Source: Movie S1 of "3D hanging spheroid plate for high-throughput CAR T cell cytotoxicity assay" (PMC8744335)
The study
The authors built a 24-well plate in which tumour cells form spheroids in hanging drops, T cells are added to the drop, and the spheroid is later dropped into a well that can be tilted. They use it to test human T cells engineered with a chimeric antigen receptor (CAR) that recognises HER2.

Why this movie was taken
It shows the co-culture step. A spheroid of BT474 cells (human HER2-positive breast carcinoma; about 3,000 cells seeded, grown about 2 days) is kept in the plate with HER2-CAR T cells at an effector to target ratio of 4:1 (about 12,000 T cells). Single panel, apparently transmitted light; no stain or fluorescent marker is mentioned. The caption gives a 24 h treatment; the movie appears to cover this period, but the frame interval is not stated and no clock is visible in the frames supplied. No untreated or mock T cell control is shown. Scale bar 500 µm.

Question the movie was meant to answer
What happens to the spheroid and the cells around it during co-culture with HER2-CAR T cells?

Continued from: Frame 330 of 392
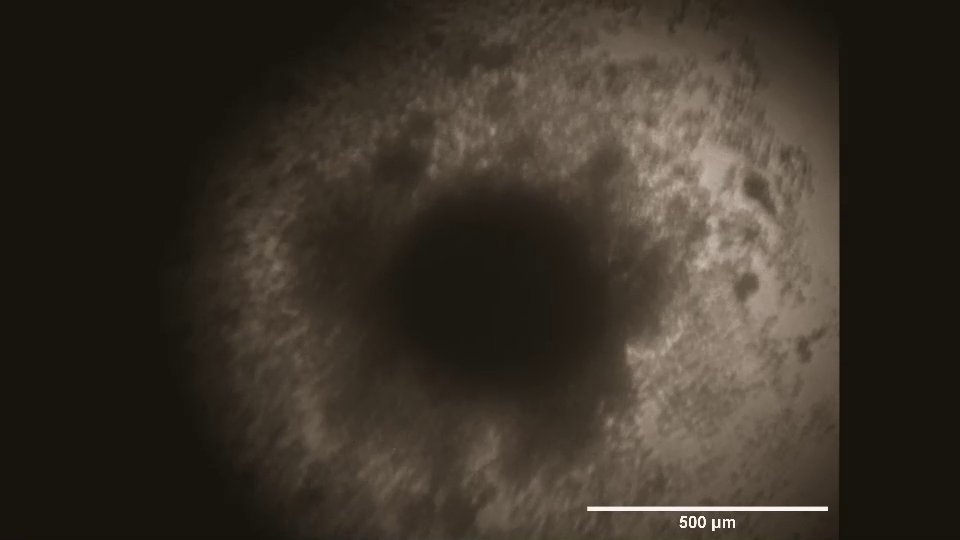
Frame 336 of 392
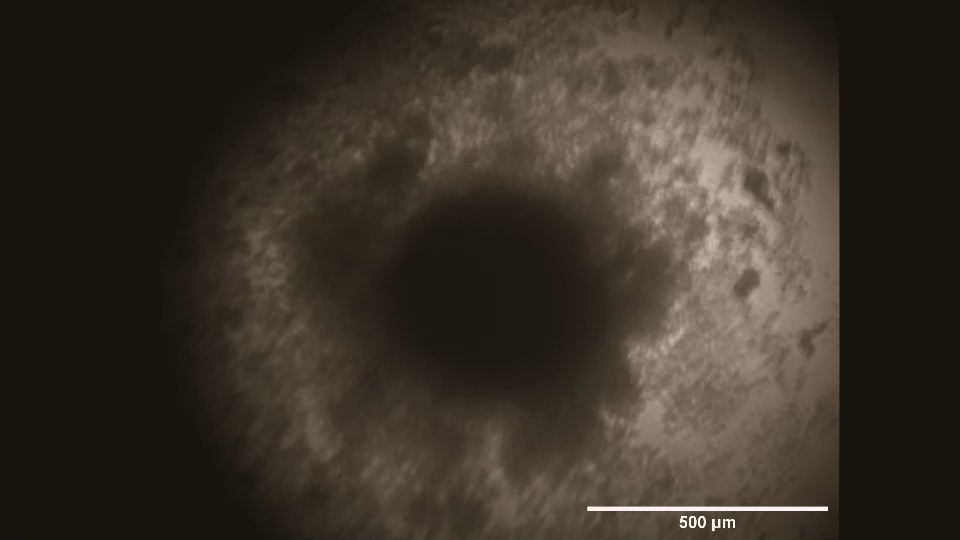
The cuff around the tumour, probably mostly T cells, is holding its arrangement over this short interval, about 22 min if frames span 24 h evenly. The two lobes on the near flank and the thin cell-poor notch between them stay in place, which favours a cohesive cuff over clumps merely passing across the tumour, but cannot show that the CAR has engaged HER2.

One isolated clump farther out, about 50–70 µm long, behaves differently: it elongates and tilts over the first few frames, then becomes more compact again, while its centre moves only about 10 µm and its neighbours barely shift. Cells crawling over one another within the clump could reshape it this way, although a loosely held aggregate turning in the fluid would look similar. The swirl remains nearly stalled.

The opaque core stays very roughly 440–470 µm wide, with no pieces visibly leaving it, so killing remains unproven.

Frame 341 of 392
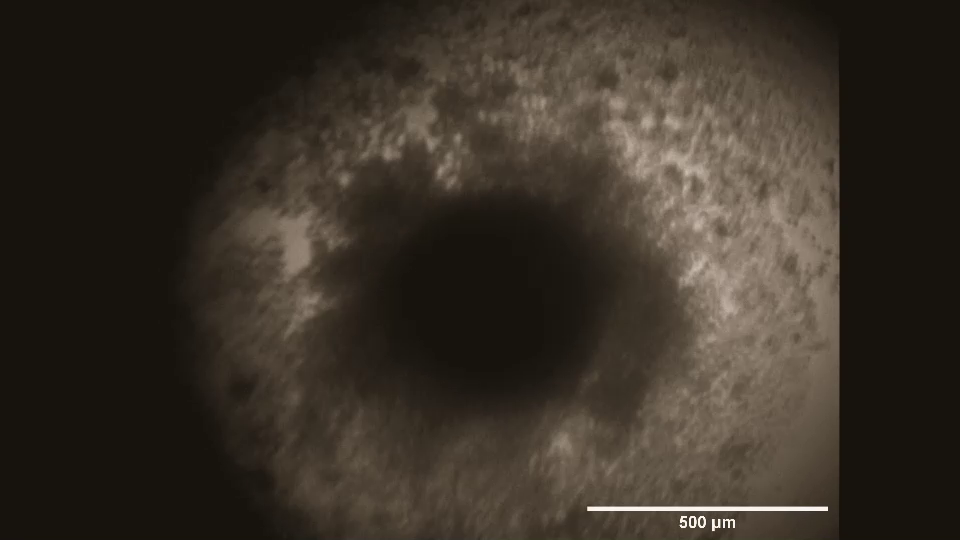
The drop's contents abruptly begin to swirl again, and the carpet and cuff, probably mostly T cells, are carried round the tumour. For three frames the clumps hold still. Within the next frame the familiar outer clumps are lost from their places, cells fill the clearing there, and cell-poor gaps appear on the opposite flank. In the last step, gaps and clumps on all sides shift counter-clockwise by roughly 65–120 µm, about 16–30 µm/min if frames span 24 h evenly. That is too fast for crawling, so renewed flow or a disturbance of the drop is likely; a recording gap could explain the first jump.

The tumour stays near the centre, and dark lobes still surround it, although the first jump is too large to follow any one lobe across it. A cuff still present after such motion supports cohesion, perhaps adhesion to the tumour, but does not show HER2 engagement.

The core remains very roughly 440–470 µm wide without obvious fragments, so killing remains unproven.

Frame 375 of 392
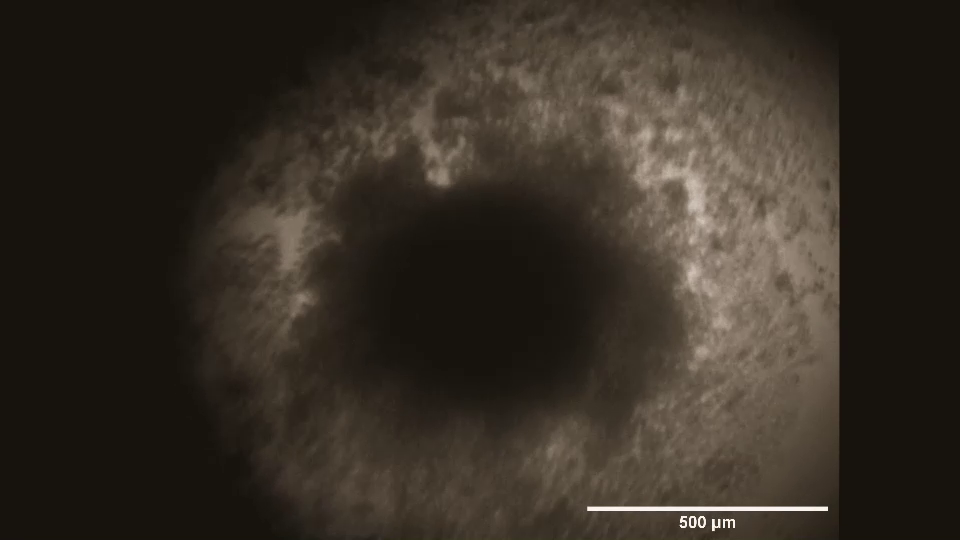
The drop's contents swing back after the fast swirl, carrying the carpet and cuff, probably mostly T cells, first one way and then the other around the tumour. The fast motion fades within about two frames. The gaps and clumps then rest, drift about 40 µm further counter-clockwise, and finally reverse, returning clockwise by about 75 µm, roughly 1 µm/min if frames span 24 h evenly. All flanks turn together with little net inward movement, so weak flow carrying a connected layer explains this better than T cells homing.

The cuff keeps its main lobes through this reversal, which supports cohesion within it. The lobe on the upper flank darkens while the cell-poor notch beside it clears down to the opaque core, and another gap widens along the flank nearer the outer clumps. Cells pulling together by adhesion, and leaving bare strips between aggregates, would explain both changes. T cell activation could strengthen this clustering, but HER2 engagement is not shown. The cuff is also discontinuous, so T cell contact is probably uneven around the tumour.

The core stays very roughly 440–470 µm wide, with no fragments visible in the cleared notch. Killing beneath the cuff or inside the core would remain hidden.

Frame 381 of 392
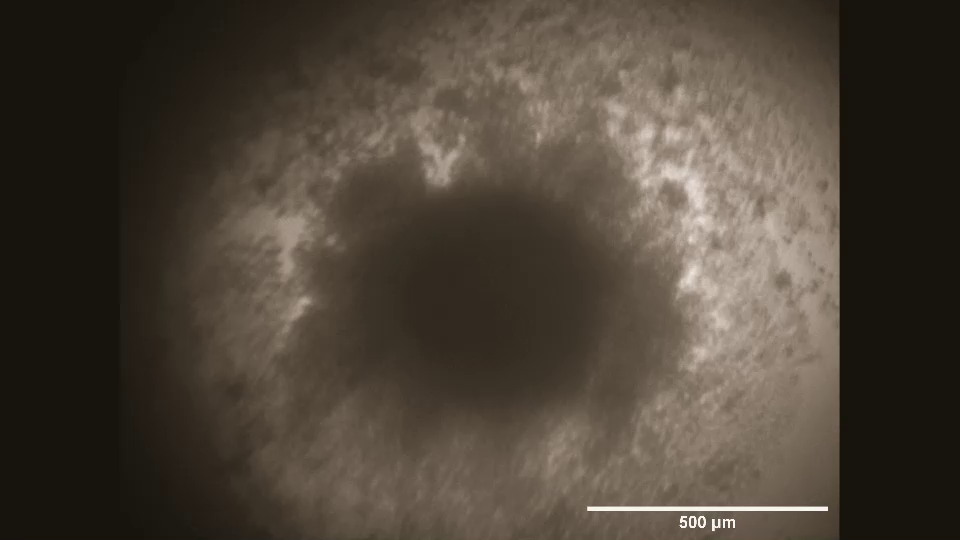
The cuff and surrounding carpet, probably mostly T cells, hold their arrangement for about 22 min if frames span 24 h evenly. The cell-poor notch on the upper flank, the gaps on both sides and the outer clumps stay within roughly 10 µm of their places, so the slow swing that had been turning the layer pauses. The notch and lobes keeping their shape fits a cohesive cuff, although CAR–HER2 binding is still not shown.

The tumour seems to swell into a black mass and then turn paler, but the whole drop dims and brightens with it while cells stay put, so this is light or exposure rather than growth or lysis.

The brighter view separates a semi-transparent, uneven cuff, about 100 µm or more deep in places, from the denser core. No fragments appear, and killing remains unproven.

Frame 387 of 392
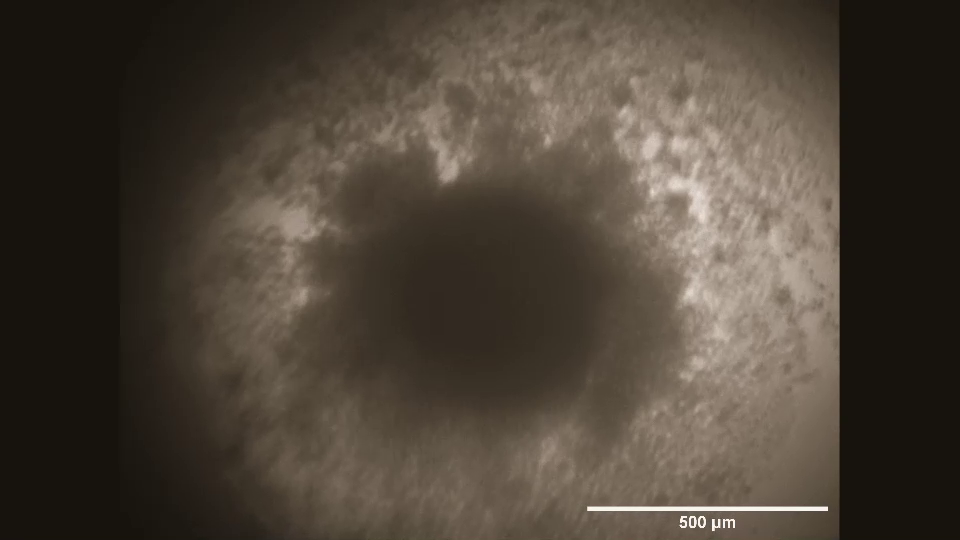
The cuff and the surrounding carpet, probably mostly T cells, have begun to turn slowly together around the tumour again, ending the stillness of the previous interval and in the same clockwise sense as before that pause. The upper notch, the gaps on both flanks and the outer clumps all shift by roughly 15–25 µm. That is only about 3 degrees, or nearly 1 µm/min if frames span 24 h evenly, and the drift is fairly steady from frame to frame.

Individual T cells could crawl at this speed, but shared rotation around the drop fits weak flow carrying a loosely connected layer better than cells homing on the tumour. The lobes turn with little change in shape, which supports cohesion within the cuff. Whether the opaque core turns with it cannot be seen, so firm attachment to the tumour, through CAR–HER2 or otherwise, remains untested.

The core keeps its size, and no fragments appear in the cleared notch, so killing remains unproven.

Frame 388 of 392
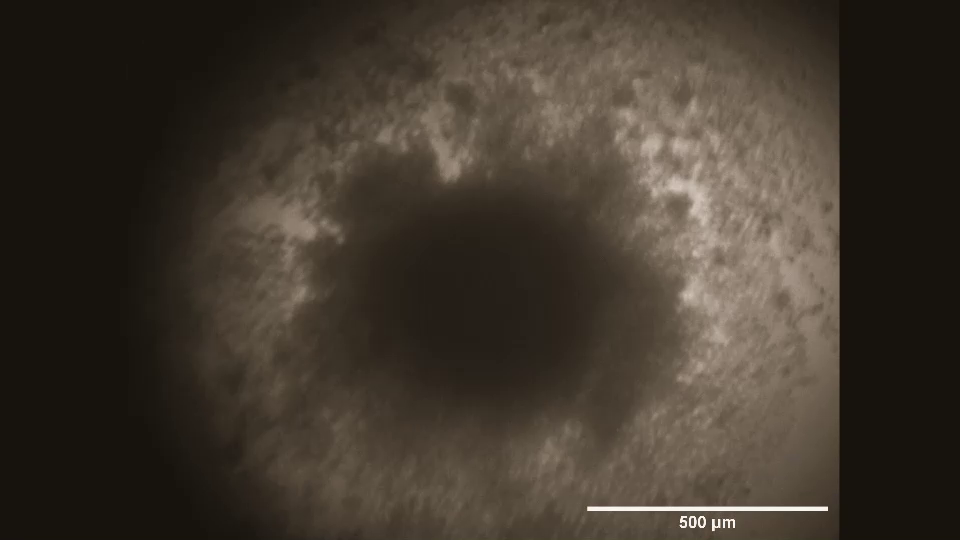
The cuff and carpet, probably mostly T cells, keep almost the same arrangement over this single interval, about 4 min if frames span 24 h evenly. The upper notch, the flank gaps and the outer clumps stay within roughly 5–15 µm of their places. The clearest shift, in a clump on the outer near flank, is along the rim rather than toward the tumour, which fits the weak drift seen just before continuing, although one step is too short to separate flow from crawling.

At the carpet's thin outer edge, a few cells now appear as a curved strand roughly 60–80 µm long. They may be sticking end to end, but slightly sharper focus could simply reveal an existing line of cells.

The tumour core looks blacker because the whole drop has dimmed again, so this is not growth or compaction. The lobes persist and no fragments appear in the notch; killing remains unproven.

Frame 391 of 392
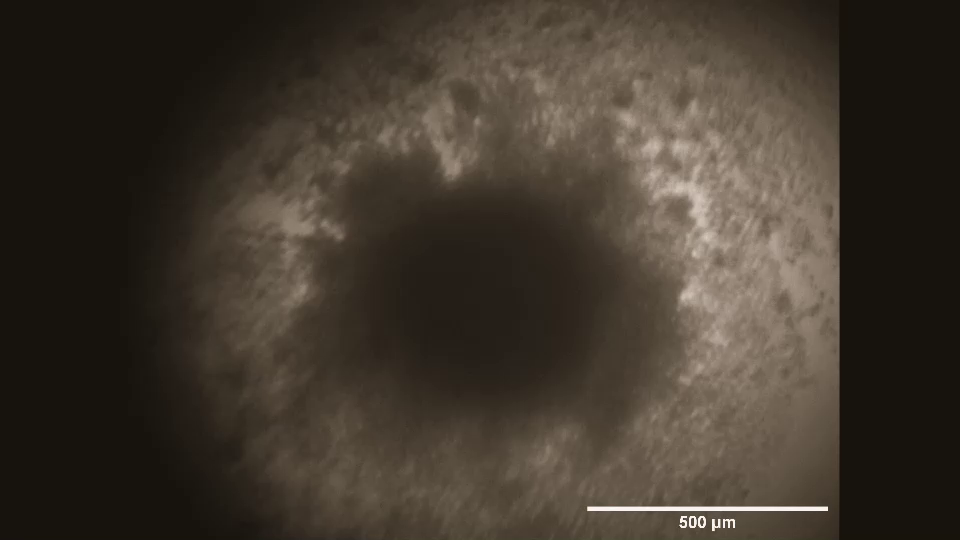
The cuff and carpet, probably mostly T cells, are still creeping around the tumour when new information runs out. In the one fresh step of this stretch, about 4 min if frames span 24 h evenly, the layer moves a few micrometres with the weak clockwise rotation seen before. The remaining frames repeat one picture, so their stillness says nothing about the cells. Crawling within the clumps would be hard to see at this scale in any case.

Near its end, the movie supports accumulation better than visible destruction: scattered cells have become a dense, lobed and discontinuous cuff around the spheroid, through cell clumping, settling and intermittent flow. CAR–HER2 binding could help hold it there, but mock T cells might gather similarly. The opaque core neither shrinks nor visibly sheds fragments, but its shadow now includes cells lying against and over the tumour, so it does not report the size of the tumour itself. Death or tumour loss beneath the cuff remains possible; testing it would need a viability marker and a control.

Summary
A compact BT474 spheroid shares a hanging drop with loose cells, probably mostly HER2-CAR T cells. Drop shape, flow and cell adhesion appear to control their contact. Times assume that the frames span 24 h evenly. At the start, the tumour is about 380 µm wide and smooth-edged amid dispersed cells. During the first 2–3 h, abrupt flow shifts the tumour back and forth, tears and refills the cell carpet and carries clumps past it. By 4.5 h (frame 73), many separate clumps surround it. From about 4.5 to 17 h, the carpet draws inward while slowly swirling, first counter-clockwise and then, from about 11 h (near frame 178), clockwise; clumps merge, reach the tumour and are smoothed into its outline (frames 123–280). By 20 h, the swirl has nearly stalled and a lobed cuff is building. A brief fast swirl near 21 h (frames 340–341) is followed by a slow swing one way and back (frames 343–375), through which the cuff keeps its main lobes. At the end, the cuff and tumour span roughly 750 µm around an opaque core of very roughly 440–470 µm. The last new picture is frame 389.

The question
The movie answers this partly. It shows clearly that surrounding cells clump and gather into an irregular, discontinuous cuff, and that the smooth spheroid outline is lost (frames 1, 73, 221, 280, 330 and 391). It does not establish what happens to the tumour cells. The opaque core does not shrink and no fragment visibly leaves it, but the core's shadow comes to include docked and overlying cells, so it no longer measures the tumour and could hide death or loss. Part of the ragged, semi-transparent margin could be loosened tumour cells; visible clump arrival in frames 172–221 and 281–330 makes accretion likelier for at least some of it. The paper's second movie, taken after 24 h of treatment and tilting, shows a rough-edged mass only about 125–150 µm across among scattered single cells. That would fit tumour loss and a cuff that comes away easily, but it is not said to be this spheroid and its starting size is not shown. Without markers or a mock T cell control, HER2-specific binding and killing remain unproven here.

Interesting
1. Clumps form hundreds of micrometres from the tumour by frame 73. T cells may adhere to one another without continuing tumour contact, perhaps through LFA-1 and ICAM-1; in mouse CD8 T cells, blocking either reduces clustering after activation (PMC6143661). I am fairly sure of the clumping, but unsure of its cause or cell identity. Label both cell types, compare mock T cells and tumour-free drops, and block LFA-1.

2. The carpet moves inward together and opens gaps while its rotation reverses (counter-clockwise, then clockwise, frames 123–280; again in frames 343–375). Flow carrying a cohesive layer explains the turning far better than individual homing, and confidence in that is high. The smaller inward drift is less certain, since sliding, contraction and attraction would look alike. Track tracer beads beside labelled T cells, and repeat with inert spheroids or T cells with inhibited actin.

3. The cuff keeps its lobes through the slow swing after the late swirl, and a notch clears down to the core (frames 341–389). T cell contact, and therefore killing, could be uneven around the tumour. I am confident that the cuff is uneven, but not that it is bound. Three-dimensional imaging with a caspase reporter, using HER2-negative spheroids and mock T cells as controls, could test whether death follows cuff coverage.

